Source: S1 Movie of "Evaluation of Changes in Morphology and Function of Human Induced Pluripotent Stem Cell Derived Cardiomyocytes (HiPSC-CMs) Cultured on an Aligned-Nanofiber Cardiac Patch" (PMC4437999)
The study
The authors grow cardiomyocytes derived from human induced pluripotent stem cells either on standard flat culture plates or on a sheet of aligned polymer (PLGA) nanofibers, and compare the cells' structure and function on the two surfaces.

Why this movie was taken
It is the flat-plate condition, filmed after 2 weeks in culture with a 20X objective; a companion movie shows cells on nanofibers. Both surfaces were coated with gelatin before seeding. No electrical pacing or drug is mentioned for this movie. It is a single panel showing red signal on a dark background. The paper does not say what the red reports here; elsewhere it uses a red MitoTracker dye for mitochondria in live cells, so that is possible but unconfirmed. No clock, scale bar or frame interval is given, and many frames in the file are repeats, so real time is unknown.

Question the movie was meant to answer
What movement, if any, do the cells on a flat plate show, and how does it compare between different parts of the field and over time?

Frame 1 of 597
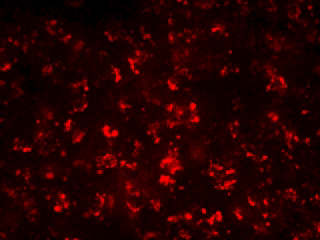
The system is a layer of human cardiomyocytes derived from induced pluripotent stem cells, two weeks on a gelatin-coated flat plate that gives them no directional cue. Such cells are known to beat without pacing: the immature membrane drifts to threshold, calcium enters through L-type channels and triggers more release from the sarcoplasmic reticulum, and sarcomeres shorten until calcium is pumped away. Gap junctions can pass the excitation between neighbours, so a well-coupled sheet beats nearly together, while poorly coupled patches keep their own rhythm.

The label sits in granular clumps, some curved or ring-like around a dark centre, as expected if organelles crowd around an unstained nucleus. Mitochondria would fit, since they supply the ATP for contraction and calcium pumping, but the dye's identity is unconfirmed. Cell borders and sarcomeres are not visible, so the clumps will serve as markers carried along by any contraction. Their displacement can show whether regions move together and in which direction.

For now, the clumps are scattered with no common long axis, consistent with cells spread in random orientations. Blurred patches among sharp ones suggest that some cells lie at other depths. One frame cannot show whether the cells are contracted, relaxed or quiescent.

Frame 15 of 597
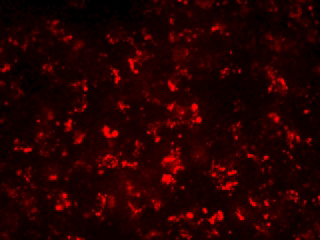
The layer is now moving, and unevenly in both direction and timing. Left-hand cells go first, including one isolated clump near the lower left that travels more than twice as far as a typical clump. The central cells follow almost at once and the far-right cells last. By the end of the interval most of the layer is displaced roughly rightward, but clumps high on the left move upward, and several clumps left of centre barely move or edge the opposite way. Stage drift would carry everything equally and at once, so local forces within the layer are the better explanation, probably sarcomere shortening or the recoil after it. Focus change could add to the small differences.

The central cells hold still at first, then shift in a short step and keep the new position. Most clumps largely keep their form and spacing, suggesting that organelles are carried passively with the cell body. The staggered start could be excitation reaching the cells in turn, cells that shorten at different speeds, or later cells being drawn along by earlier ones through cell–cell junctions. There has been no return stroke yet, so I cannot say whether this is contraction or relaxation, or that it is rhythmic.

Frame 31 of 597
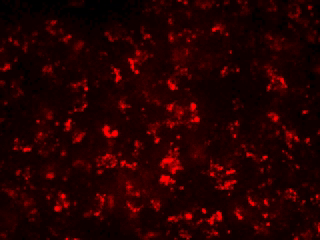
The layer now makes what looks like a return stroke. The central and right-hand cells, which had been displaced rightward, move back leftward until only about a tenth of the displacement remains. Reversal along the same line argues for an elastic contraction–relaxation cycle rather than cell migration, which would be unlikely to retrace itself. Most of this shift comes late in the interval, after these cells have held near their displaced position.

Several clumps left of centre barely move or edge slightly rightward, so the regions again move differently, as uneven pulling within a tethered sheet would produce. The left-hand cells start back first: the isolated lower-left clump, its neighbours along the bottom and the clumps high on the left are already returning while the centre and right are still displaced. As the left also moved first on the way out, its cells seem to run slightly ahead through the whole event, which favours separate timing over that one clump simply being loosely held.

If this is a beat, one direction is sarcomere shortening and the other is recoil as calcium is cleared, but the label cannot tell which. One back-and-forth does not establish rhythm.

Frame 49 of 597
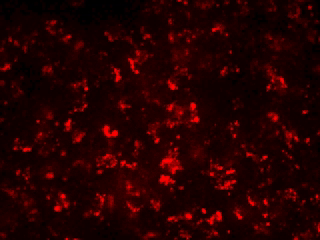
The layer is now almost still. The cells finish settling, creeping back over the last tenth or so of their displacement in the same direction as the return stroke, and no new stroke appears. This slow tail leads towards the original position rather than onward to a new one, which supports reading the earlier movement as a brief mechanical event and not migration. A fast recoil followed by slow settling would fit viscoelastic tissue, or residual cross-bridges detaching as the last calcium is cleared; the label cannot separate these.

This pause probably corresponds to the resting phase between beats, when cytosolic calcium is low, cross-bridges are mostly detached and the membrane of a spontaneously active cell drifts back toward threshold. If so, the earlier, mainly rightward shift was the contracted state and the leftward return was relaxation. That remains a guess, because the cells also held still while displaced. No region moves on its own here, so there is no sign of a patch beating independently during this interval. A second stroke is still needed to show rhythm.

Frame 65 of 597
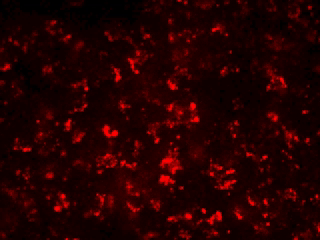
The layer stays quiescent: the central and right-hand cells hold their returned position apart from the last, barely measurable settling, and the clumps left of centre, including the isolated lower-left one, show no displacement beyond flicker. The cells are back where they began. No second stroke has begun, and no patch moves on its own.

The cells have now held this position for about twice as many frames as they held the displaced one. The repeated frames come at an even four or five per image, so they do not distort that comparison unless the original recording was uneven. It favours this being the relaxed state, with cross-bridges mostly detached and calcium low, because a spontaneously beating cardiomyocyte usually spends longer at rest than shortened. The pause would fit slow pacemaker depolarisation between widely spaced beats, but a layer that twitched once and stopped would look the same. The label follows position, and nothing here reports voltage or calcium, so rhythm remains unproven.

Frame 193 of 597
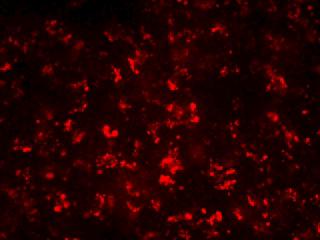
The layer is beating repeatedly, so the single-twitch alternative left open earlier can be dropped. Two full strokes occur, beginning about 64 frames apart and matching the first in size. In each, the cells reach their furthest point within a short stretch, return, and then stay nearly still for the larger part of the cycle. They settle at nearly the same positions as at the previous note, so elastic recoil restores the tissue after each stroke, with no clear net creep or loosening.

The short excursion and longer rest strengthen the reading of the displacement as contraction: calcium release probably drives sarcomere shortening, then calcium reuptake allows relaxation while the membrane drifts toward threshold. The same order also returns: left-hand cells move out and come back first, the central cells follow, and the right-hand cells are last, by roughly a twentieth of a cycle. Independent pacemakers would drift apart, so the cells share one rhythm with a fixed delay. That could be excitation spreading, slower shortening on the right, or right-hand cells being pulled along. The label clumps keep their form and approximate brightness, giving no visible sign of deterioration.

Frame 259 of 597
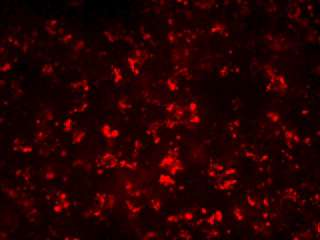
The layer makes one more beat from essentially the same resting state. The left-hand cells lead, the central cells and those just below follow, and the cluster to their right and the far-right cells come last; they return with the left again ahead. Clumps across the layer end almost exactly where they were at the previous note, with similar brightness and no visible change in form. In the pause the cells only settle slowly over the last tenth or so of the stroke.

This stable resting position argues against a progressive contracture, in which incomplete calcium clearance would leave the cells increasingly shortened. Calcium reuptake and cross-bridge detachment are therefore probably keeping pace with the beats, and the adhesions to the plate appear to hold without visible slippage. The repeatedly small excursion would fit stiff anchorage to the plate, or partly opposing pulls from randomly oriented cells, though neither can be tested here. No patch is clearly beating independently: the regional delay is the same as before. Whether electrical coupling or passive pulling keeps the regions in step remains unresolved.

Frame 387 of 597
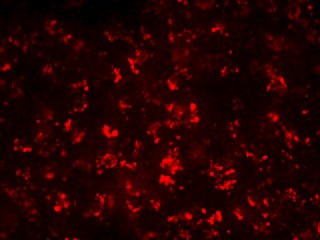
The layer makes two more beats without a detectable change in its pattern. In each, the left-hand cells move first, then the central cells, then the barred cluster to their right; they peak briefly, return, and stay at rest for more than half of the cycle. The label clumps then sit almost exactly where they did at the previous note.

The unchanged rest position, steady excursion and long pause suggest that each contraction is still followed by full elastic recoil, with calcium clearance, cross-bridge detachment and plate adhesion probably all stable. The beats so far begin 64–65 frames apart, which would fit a regular spontaneous pacemaker. Frame repeats are even and no earlier beat is simply replayed, since the image noise differs each time, so the regularity probably belongs to the cells. The real rate is still unknown.

No cell cluster beats out of step beyond the small fixed delay. That suits a shared excitation, but passive pulling by a few strong cells would look similar.

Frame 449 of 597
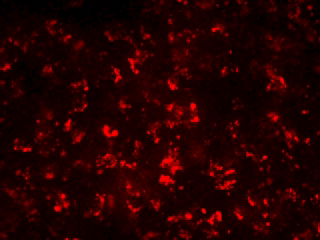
The layer makes one complete beat, as large as the earlier ones, and is back at rest by the end of the interval. The left-hand cells again lead on the way out and on the return, with the central cells and the barred cluster behind them. Clumps then occupy nearly the same places as at the previous note, with similar form and brightness, so there is no sign of progressive shortening, detachment or remodelling. Calcium removal and cross-bridge release are therefore probably still complete enough to let adhesions and passive elasticity restore the resting shape after each beat.

If the label is a mitochondrial dye, its steady signal would be compatible with polarised, energised mitochondria, but a retained dye would look the same. The coarse bars in the right-hand cluster are too widely spaced relative to the cell-sized cluster to be sarcomeres, and are more likely grouped organelles. Whether neighbours are electrically coupled remains unresolved.

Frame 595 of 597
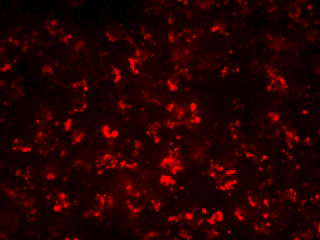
The layer makes three more beats, and the last comes early: the ninth follows its predecessor by the usual 65 frames, but the tenth begins only about 52 frames after the ninth, roughly a fifth sooner. The early stroke is as large as the others, and the left-hand cells again lead the right-hand ones by the same delay. The whole field therefore follows the altered timing together, as it would if one pacemaker or a shared excitation set the beat. A premature firing or pacemaker variability could shorten the interval, but images lost from the late, nearly motionless rest would look similar.

The movie ends as this stroke is relaxing. About three-quarters of the displacement has been recovered. The left-hand cells are nearly home, while the cells at the right of centre still keep a third or more of theirs, so recoil is under way but not complete.

The left starts first, yet most of the layer moves rightward and the clumps left of centre barely move. One pull from a single place does not explain this; several local contractile centres with uneven anchorage are likelier. Position alone still cannot separate electrical coupling from passive pulling.

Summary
Human stem-cell-derived cardiomyocytes on a flat plate beat repeatedly in this movie, with no pacing mentioned. From other work, each beat probably begins with pacemaker depolarisation. Calcium release then shortens sarcomeres, and calcium reuptake lets elastic tissue and adhesions restore resting shape. The movie reports only the displacement of labelled clumps.

Across the field, ten strokes reach half displacement near frames 5, 69, 133, 198, 263, 327, 391, 456, 521 and 573. Each displacement lasts about 19 frames. The first nine beats are 64–65 frames apart, so the cells rest for roughly two-thirds of a cycle; the last interval is shorter, about 52 frames. Stroke size stays within a few per cent. Cells return to nearly the same positions (frames 193, 259, 387 and 449), settling slowly over the last tenth or so of the stroke during each pause, without visible net migration, contracture or detachment. The final stroke is about three-quarters relaxed at frame 595. Each image is repeated an even four or five times and no beat is a replay of another, so relative timing can be trusted if the recording was even, but there is no real beat rate.

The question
The movie answers most of it. It clearly shows small, repeated, reversible strokes that are shared by the field but not identical across it. Comparing rest (frame 387) with full displacement (frame 581), most cells shift within about 60 degrees of rightward. Clumps high on the left move upward, and many left of centre barely move or edge leftward. The isolated lower-left clump moves right and slightly down, more than twice as far as a typical clump. Timing also differs: left-hand cells reach half displacement before right-hand cells, and return before them, by about a twentieth of a cycle in every beat. Over time the pattern is steady apart from the early last beat. True rate, force and electrical synchrony cannot be judged. In the companion nanofiber movie, the spread of start times between places is smaller in recorded images, with no left-to-right trend, and the beats are about 2.4 times as frequent per recorded image. That comparison holds only if both were filmed at the same rate, and it is one field each.

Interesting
1. The beat has a fixed order, left before right, outward and back. I am confident of the order, less of its cause. In another flat human cardiomyocyte sheet beating spontaneously, excitation crossed in one direction while contraction started at several sites (PMC7511828), so mechanical order need not map electrical spread. Slow coupling, slower shortening on the right or passive pulling could all contribute. Fast voltage and displacement imaging, before and after gap-junction block, would separate them.

2. The last stroke starts about a fifth of a cycle early, at full size and with the usual regional order. It could be a premature beat or pacemaker variability. The settling before it shows no visible jump, but images missing from the late rest would be hard to detect. I am sure of the short interval, only moderately of a biological cause. Original timestamped footage with voltage imaging would decide.

3. Left-hand clumps diverge during a stroke (frames 387 and 581), some upward, some rightward, some hardly moving. This argues against one main pull and suggests several local contractile centres, or uneven anchorage. I am confident of the divergence, less of its cause. Traction-force microscopy with sarcomere labelling would test it.

